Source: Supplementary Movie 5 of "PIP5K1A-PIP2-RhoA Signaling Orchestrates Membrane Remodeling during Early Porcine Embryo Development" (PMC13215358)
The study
The authors use in vitro matured pig oocytes activated by electrical pulses without sperm (parthenogenetic embryos). They deplete, overexpress or mutate PIP5K1A, an enzyme that makes the membrane lipid PIP2, and image membrane, actin and division.

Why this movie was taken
It is part of the tests of individual PIP5K1A domains. Embryos express PIP5K1A with two activation-loop lysines changed (K365N/K366N), fused to mCherry (labelled red, appears orange), together with tubulin-eGFP (green, microtubules). Three panels, A, B and C, show separate recordings. In each, columns are tubulin, mutant PIP5K1A and merge; rows are two optical slices. Elsewhere the paper defines slice 1 as the central layer and slice 2 as the top layer of flattened embryos; this probably applies here. The printed clock runs from 00:00 to 09:50, stated to be minutes:seconds; the frame interval is not given. Scale bar 25 µm.

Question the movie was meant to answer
Where is the mutant protein over time, how does its position relate to tubulin, and what happens to cell shape and division?

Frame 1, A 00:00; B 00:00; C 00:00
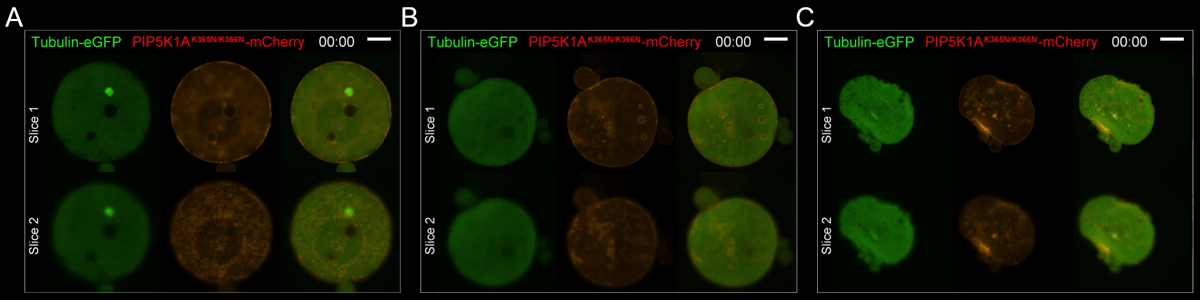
These are parthenogenetic pig embryos, large eggs started into development without sperm, in which a microtubule spindle must separate the chromosomes and an actomyosin cortex must then cleave the cytoplasm. PIP5K1A normally makes PIP2 at the inner face of the plasma membrane; in other cells PIP2 anchors cortical actin and helps stabilise the cleavage furrow. The enzyme's activation loop guides membrane binding and substrate choice, and lysine mutations there have disrupted plasma-membrane localisation in earlier work (reviewed in PMC11405805), so this mutant tests whether PIP5K1A still reaches the membrane and whether cells expressing it divide normally. Neither PIP2 nor actin is labelled here.

At the start, the mutant has not lost the membrane entirely: it outlines embryos A and B, unevenly in A, but also occupies the cytoplasm as haze, puncta and small rings around tubulin-free vacuoles. Embryo A is round and uncleaved, with tubulin concentrated in one compact focus about 11 µm across, possibly a small or end-on spindle, which the mutant does not obviously share. Embryo B has no spindle and excludes tubulin from an off-centre disc about 15 µm across, probably an intact interphase nucleus; its attached spheres could be polar bodies or fragments. Cell C is already misshapen, with mutant concentrated along a flattened, blebbed side and in an internal spot at the middle of a thin tubulin bar about 12 µm long. One frame cannot show whether this deformation is division, fragmentation or damage.

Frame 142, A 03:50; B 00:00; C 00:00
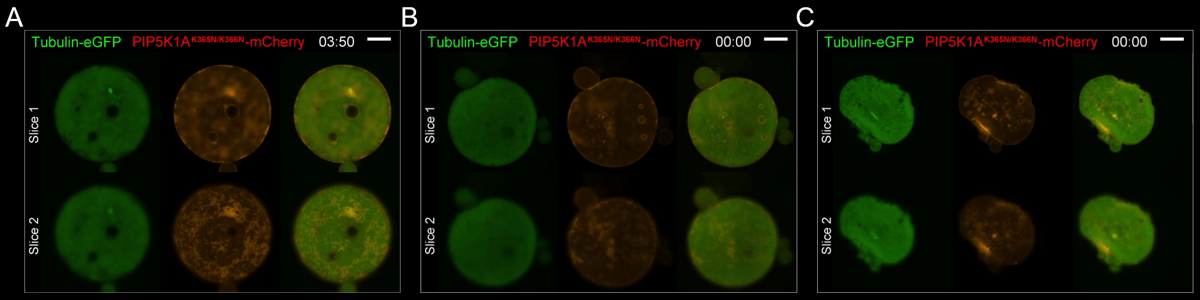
Embryo A takes its microtubule focus apart without cleaving, and the mutant PIP5K1A gathers there as the tubulin wanes. Early on, the round focus shrinks and resolves into two bright dots a few micrometres apart; these become a thin, slanted doublet, and by 03:50 one dot has nearly gone while the other remains distinct. That order would fit a spindle disassembling, or midzone microtubules compacting in a late, end-on division, but without labelled chromosomes neither is established.

The mutant, which did not obviously share this focus at the start, builds up over it steadily from the first steps and is clear by 01:00, doubling over its surroundings by about 02:00. Its gathering therefore runs alongside the loss of tubulin rather than following it. The patch keeps its fine mesh in slice 2 but looks blurred in slice 1, so much of it probably lies in the membrane nearer that slice, perhaps the overlying plasma membrane, above the microtubules. The rest of the slice 2 mesh coarsens into patches, suggesting clustering of cortical membrane. The mutant still outlines the surface, and no furrow forms. Panels B and C are held at 00:00, so their stillness says nothing about those cells.

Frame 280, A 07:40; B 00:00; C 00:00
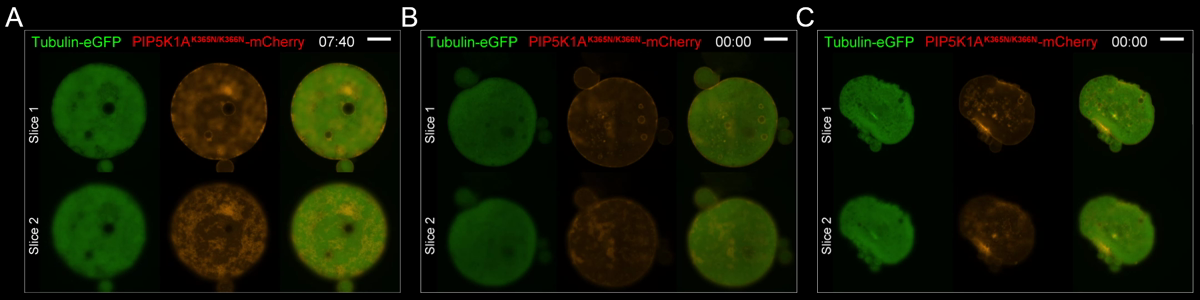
Embryo A loses its last compact microtubule structure, and a tubulin-poor domain takes its place. The remaining small spot is gone by about 04:40 and does not return. Around it, a patch of cytoplasm some 22 µm wide, already faintly tubulin-poor before 04:00, settles at about four-fifths of the surrounding tubulin level by 05:20 and persists. This could be a nucleus re-forming at mitotic exit, since nuclei exclude tubulin, and would then mean the embryo left mitosis without dividing.

The mutant PIP5K1A cluster outlasts the tubulin, and its outline closely matches the tubulin-poor domain. Dense membrane could therefore also be displacing cytoplasm there; a chromosome or nuclear-envelope label would be needed to choose. The persistence shows that the cluster does not need a visible microtubule structure to stay in place. In slice 2 its patchy network shows little further coarsening. The mutant also remains at the surface in uneven patches and rims dark inclusions, probably vacuoles or lipid droplets. The smaller inclusion gradually narrows, by shrinking or drifting out of focus.

The embryo keeps its round outline, with no furrow. Panels B and C remain held at 00:00.

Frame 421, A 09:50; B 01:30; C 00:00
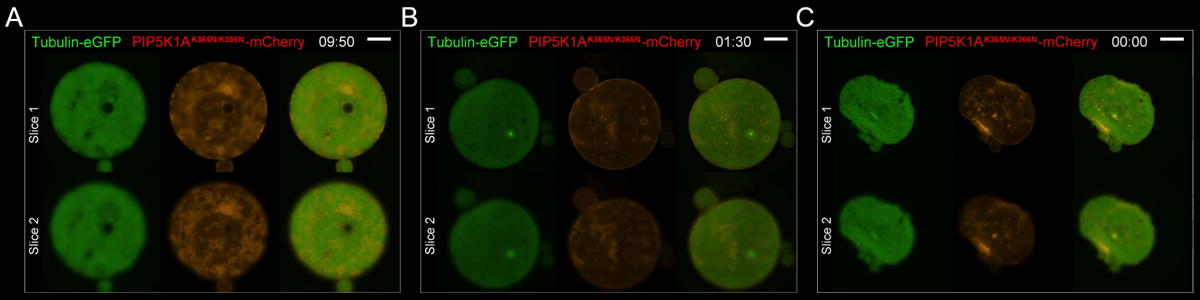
Embryo B breaks down its nuclear envelope and enters M-phase. The tubulin-free nucleus stays intact through 00:40, its contrast weakens at 00:50, and by 01:00 tubulin floods the former nuclear space and exceeds the cytoplasmic level by about 30%. Microtubules then condense inside that space, so a bright focus with a softer halo sits there by 01:30. A structure born at the nucleus in this order is probably a spindle starting to assemble around the chromosomes, although these are unlabelled. It resembles embryo A's starting structure.

The mutant PIP5K1A shows no clear matching enrichment as the envelope opens or the focus forms; it stays on B's surface, puncta and vacuole-like rings, so early spindle microtubules do not visibly recruit it. B remains round.

Embryo A ends at 09:50 uncleaved, without a new spindle, its mutant cluster and the matching tubulin-poor domain still present; its recording is now held there.

Going from nuclear breakdown to a compact focus within a minute would be surprisingly fast. Mouse zygotes take about 96 minutes from breakdown to anaphase (PMC5575289), so the clock may really be hours:minutes. If so, A went about five hours without cleaving after losing its tubulin focus, making failed division more plausible. C has not started.

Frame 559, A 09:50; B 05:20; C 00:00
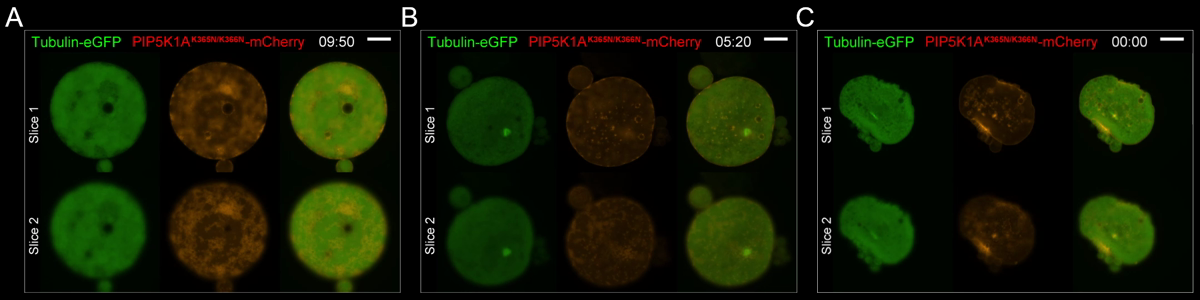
Embryo B builds its microtubule focus into a fuller structure and then starts taking it apart, still without cleaving. Tubulin thickens into a bright, compact body by 02:10, is largest at about 03:40, some 13 µm across, with about three lobes, and shrinks and dims through 04:40 to 05:20. Growth, reorganisation and decline at the site of the former nucleus fit a small spindle seen obliquely or end-on; the lobes could also mean more than two poles. Chromosome separation cannot be judged.

The mutant PIP5K1A shows no clear enrichment there at first, but as tubulin wanes at 04:40 to 05:20 a patch gathers over the focus. It is speckled in slice 2 and only a haze in slice 1, so it probably begins in membrane nearer slice 2, perhaps the overlying plasma membrane. As in embryo A, the mutant gathers while microtubules decline; microtubule loss need not cause it. Meanwhile B's broad slice 2 patches fade and scatter into puncta from about 04:00, and more puncta dot the cytoplasm and surface, so mutant-bearing membrane is being reorganised well beyond the spindle.

Embryo B's outline flattens by a micrometre or two on the side nearest the focus, perhaps through local cortical tension or pressure from the attached fragments. No furrow follows yet. Panels A and C are held.

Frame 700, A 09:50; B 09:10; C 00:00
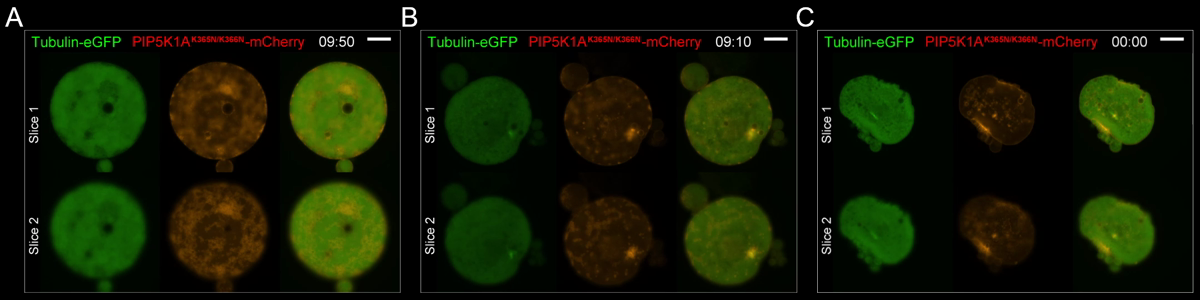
Embryo B gathers the mutant PIP5K1A into a dense cluster where its microtubule structure is breaking down, and the nearby surface then starts to buckle inward. Tubulin shrinks to a three-armed remnant by about 06:00, which could be a residual midzone or the trace of a multipolar spindle, and dims further to 09:10. The mutant patch brightens and compacts steadily from about 05:00. It is sharper in slice 2 at first, but by 08:20 it is equally sharp in both slices, so mutant-bearing membrane now extends to slice 1, perhaps because membrane is drawn inward. Two mutant-rimmed, tubulin-free rings, probably vacuoles, end up close beside it.

The remnant shifts about 7 µm from the embryo's centre toward the surface between 05:20 and 09:00. Residual microtubules may be drawn toward the mutant-rich membrane, or contraction may move the two together; dynein carrying vesicles along the microtubules is another possibility.

The earlier flattening eases only partly. The neighbouring stretch of surface, closest to the cluster, indents from about 08:00 and is a notch some 4 to 5 µm deep by 09:10. This could be a one-sided furrow driven by local actomyosin contraction, or a cortical deformation. The mutant rim shows no distinct enrichment at the notch, and the cytoplasm remains undivided. A and C are held.

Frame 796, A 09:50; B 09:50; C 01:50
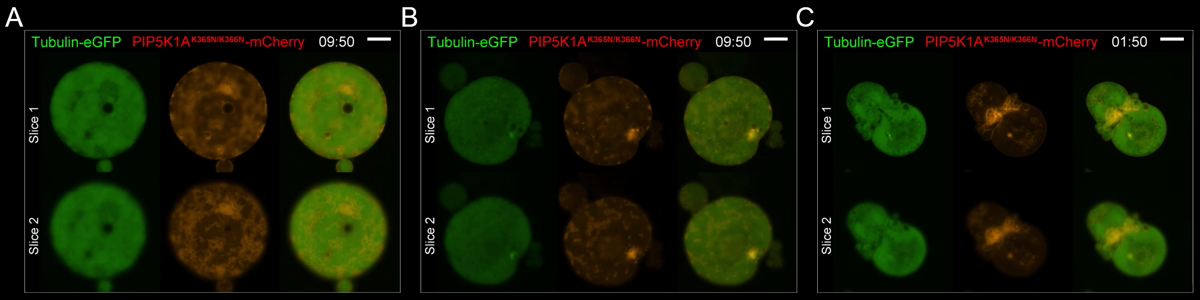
Cell C constricts into two unequal lobes, with mutant PIP5K1A concentrated in the closing cleft. The flattened, blebbed side seen at 00:00 was therefore an early site of ingression: it indents by 00:30, the opposite mutant-rich side folds in as well, and by 01:50 the two zones nearly meet across the cell. Actomyosin contraction probably drives this. The mutant thus reaches cleft membranes despite its lysine changes, but ruffled, stacked membrane could exaggerate its enrichment.

The thin tubulin bar keeps its length of about 11 to 12 µm and starts roughly along the axis on which the lobes part, with the mutant spot at its middle, so it could be a residual spindle or a microtubule bundle. It ends up wholly inside the larger lobe instead of spanning the cleft, and no midzone bridges the constriction. The contraction is thus not centred on these microtubules. Unequal cleavage and fragmentation both remain possible, and complete separation is not established. Such deep constriction in under two minutes would be remarkably fast, again favouring an hours:minutes clock.

Embryo B's notch deepens to about 7 µm before its recording ends at 09:50, uncleaved, with its mutant cluster and a faint tubulin remnant still present. A remains held.

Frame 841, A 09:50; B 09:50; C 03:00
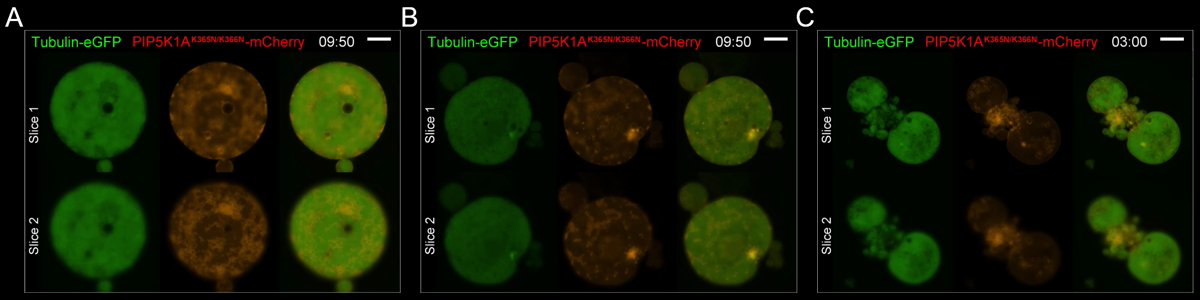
Cell C breaks apart into two unequal rounded bodies with a mass of small fragments between them, which looks more like fragmentation than clean cytokinesis. The lobes stay pressed against the mutant-rich zone through about 02:30, while blebs swell and multiply along it. By 02:50 they have moved apart, and that zone has opened into a loose cluster of tubulin-containing spheres and mutant-rich membranes. Cortical contraction probably pinched cytoplasm into blebs that then partly or fully detached, and both lobes rounded up as tension evened out.

The mutant PIP5K1A seen in the closing cleft is thus largely on this fragmenting membrane; stacked membrane may explain much of its brightness, so it need not mark a normal furrow. In the larger body the tubulin bar collapses into a short spot about 4 µm long and dims by 03:00, while the mutant spot beside it stays bright. The microtubules may be disassembling, or the bar may have turned end-on as the body rounded. No obvious partner appears in the smaller body and no microtubule bridge joins the two. Highly unequal division with severe blebbing remains possible, since chromosomes are unlabelled and thin connections could persist outside these slices.

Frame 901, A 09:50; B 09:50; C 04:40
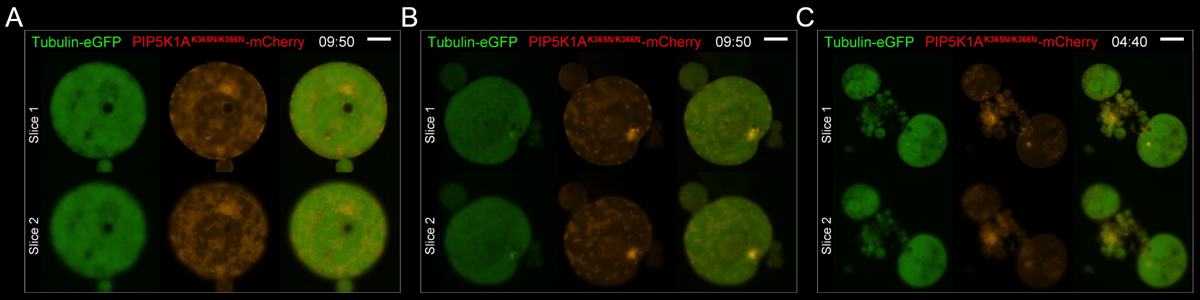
Cell C carries its fragmentation further: its two unequal bodies move farther apart, their centres parting from about 60 to nearly 90 µm, and the mass between them loosens into a straggling chain of separate small spheres. Both bodies stay smooth and round, and no new furrow forms, so the strong constriction seems to be over. The fragments may now simply be settling as adhesion between them weakens.

As the gap widens, mutant PIP5K1A marks thin, looped strands at the larger body's fragment-facing surface, clearest from 04:10. These are probably membrane tethers drawn out during separation, so some fragments may still be attached. Tubulin shows no matching bridge, which argues against a midbody.

The mutant also outlines the larger body, rims a vacuole-like inclusion that shifts toward the strands, and gathers into puncta on the opposite side. Its bright spot persists, and the short tubulin remnant there holds at roughly 1.3 to 1.4 times the cytoplasmic level. It could be a remnant spindle or a microtubule-associated membrane cluster; without a chromosome label, neither is established. A and B remain held.

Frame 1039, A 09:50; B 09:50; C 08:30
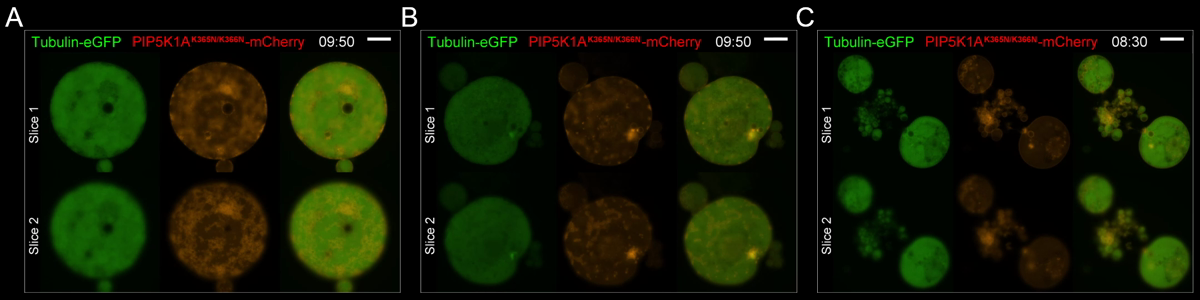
Cell C settles into separate pieces while the last concentrated microtubules in its larger body fade. The tubulin remnant drops from about 1.3 times the cytoplasmic level at 04:40 to near background by 08:00, yet the mutant PIP5K1A spot at the same place stays sharp and bright. The remnant microtubules have probably disassembled, leaving a membrane cluster that does not need them. This resembles A and B, where the mutant cluster also outlasts or outgrows the waning tubulin, and no bipolar spindle forms.

Neither body divides. The two bodies drift slowly farther apart, mostly before 07:10. The looped mutant strands at the larger body thin and break up from about 05:20, leaving a compact mutant-rich cap on its surface by 06:30, beside the vacuole-like inclusion. This supports reading them as membrane tethers, which probably snapped or retracted.

Inside the larger body, mutant puncta gather into a mottled patch by about 06:30, where tubulin is weaker. This is probably clustered vesicles excluding cytoplasm, although they could surround an unlabelled nucleus. A and B remain held.

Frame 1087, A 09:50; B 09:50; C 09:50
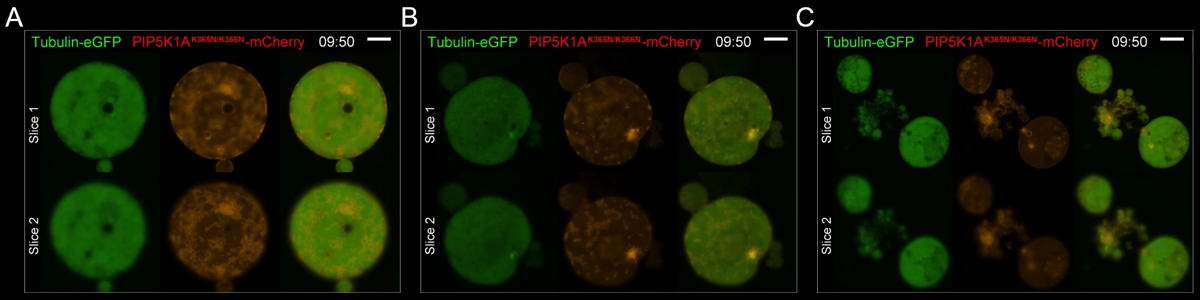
Cell C stays in its fragmented state to the end of its recording at 09:50: neither body forms a new furrow or spindle, and the fragment mass between them hardly shifts. Its mechanical rearrangement has therefore largely settled.

In the larger body, the mutant PIP5K1A cap, the rimmed inclusion, the mottled patch and the bright spot all persist, while tubulin at that spot is now barely above the cytoplasm. The mutant structures are therefore lasting membrane clusters that no longer depend on a visible microtubule bundle.

Across the three recordings, the mutant still reaches surface and internal membranes. It gathers where microtubules wane in A and B; in C it sits on the tubulin bar from the start and remains after the bar fades. In each cell, then, mutant-rich membrane is found beside declining microtubules, and in none does it take up the shape of a spindle. A and B end uncleaved, and C fragments. Without a control here, these outcomes cannot be attributed to the lysine changes.

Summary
Dividing embryos must assemble and dismantle a spindle, then cleave by cortical contraction. PIP5K1A makes PIP2 at membranes, which supports cortical actin and furrows in other cells.

Embryo A loses a compact, probably spindle-like microtubule focus. The focus becomes two dots and is gone by about 04:40, while mutant PIP5K1A gathers there, clear by 01:00. A tubulin-poor domain, matching the mutant cluster in outline, then persists to 09:50: a re-forming nucleus or dense membrane. Embryo B breaks down its nucleus between 00:40 and 01:00, and microtubules condense in the former nuclear space. The focus peaks in size at about 03:40 and is a faint remnant by 09:10. The mutant collects over it from 04:40, first in slice 2, then in both slices. A stays round; B only develops a one-sided notch from about 08:00, some 7 µm deep at the end.

Cell C, misshapen from the start, constricts by 01:50. By 02:50 it has broken into two unequal bodies with many fragments between them, which then settle. Its tubulin bar shrinks by 03:00 and fades by 08:00, while the mutant spot on it persists. This looks more like fragmentation than clean cytokinesis. The clock is probably hours:minutes: B's focus peaks 02:40 after nuclear breakdown, whereas breakdown to anaphase takes about 96 minutes in mouse zygotes (PMC5575289), and breakdown to spindle elongation about 130 minutes in human ones (PMC11199590).

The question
The movie answers this partly. Localisation is clear: the mutant outlines surfaces and occupies cytoplasmic puncta and rings (A and B, 00:00), so the two lysine changes do not abolish membrane association.

The mutant is not clearly enriched at the early foci (A 00:00, B 01:30) but accumulates as they wane (B 09:10). In C it sits on the tubulin bar from 00:00 and outlasts it (C 08:30).

A and B end uncleaved at 09:50, B with a notch, and C fragments (C 04:40). These outcomes fit defective division, but the movie cannot assign them to the mutation: it has no wild-type or uninjected control, chromosome label, PIP2 or actin readout, and only three recordings. Blebs and unequal lobes also appear in a dividing control embryo in the paper's Movie S3, so they are not specific to the mutant.

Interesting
1. Membranes carrying the mutant gather where microtubules disassemble in A and B, and appear first or sharpest in slice 2. They could be plasma membrane clustering above the spindle, as the authors' legend for A says, or vesicles carried in by dynein. The sequence is fairly certain, the mechanism is not. Test with plasma membrane, endosome, ER and chromosome markers, full z-stacks, wild-type PIP5K1A, and dynein inhibition.

2. B's tubulin remnant shifts toward the surface as the notch forms beside its mutant cluster. The authors' legend reads this as the cluster starting a furrow and recruiting the residual spindle. Late spindle signals or passive deformation could also explain it. The notch and shift are measured; a causal link is a guess. Test with RhoA, myosin and PIP2 reporters, and by local inhibition of contractility.

3. A leaves its microtubule structure behind with a tubulin-poor domain under the mutant cluster, and no furrow. If this is a nucleus, A exited mitosis without dividing; if dense membrane, it only displaces cytoplasm. The domain is certain, its identity is not. Test with DNA and nuclear-envelope labels.

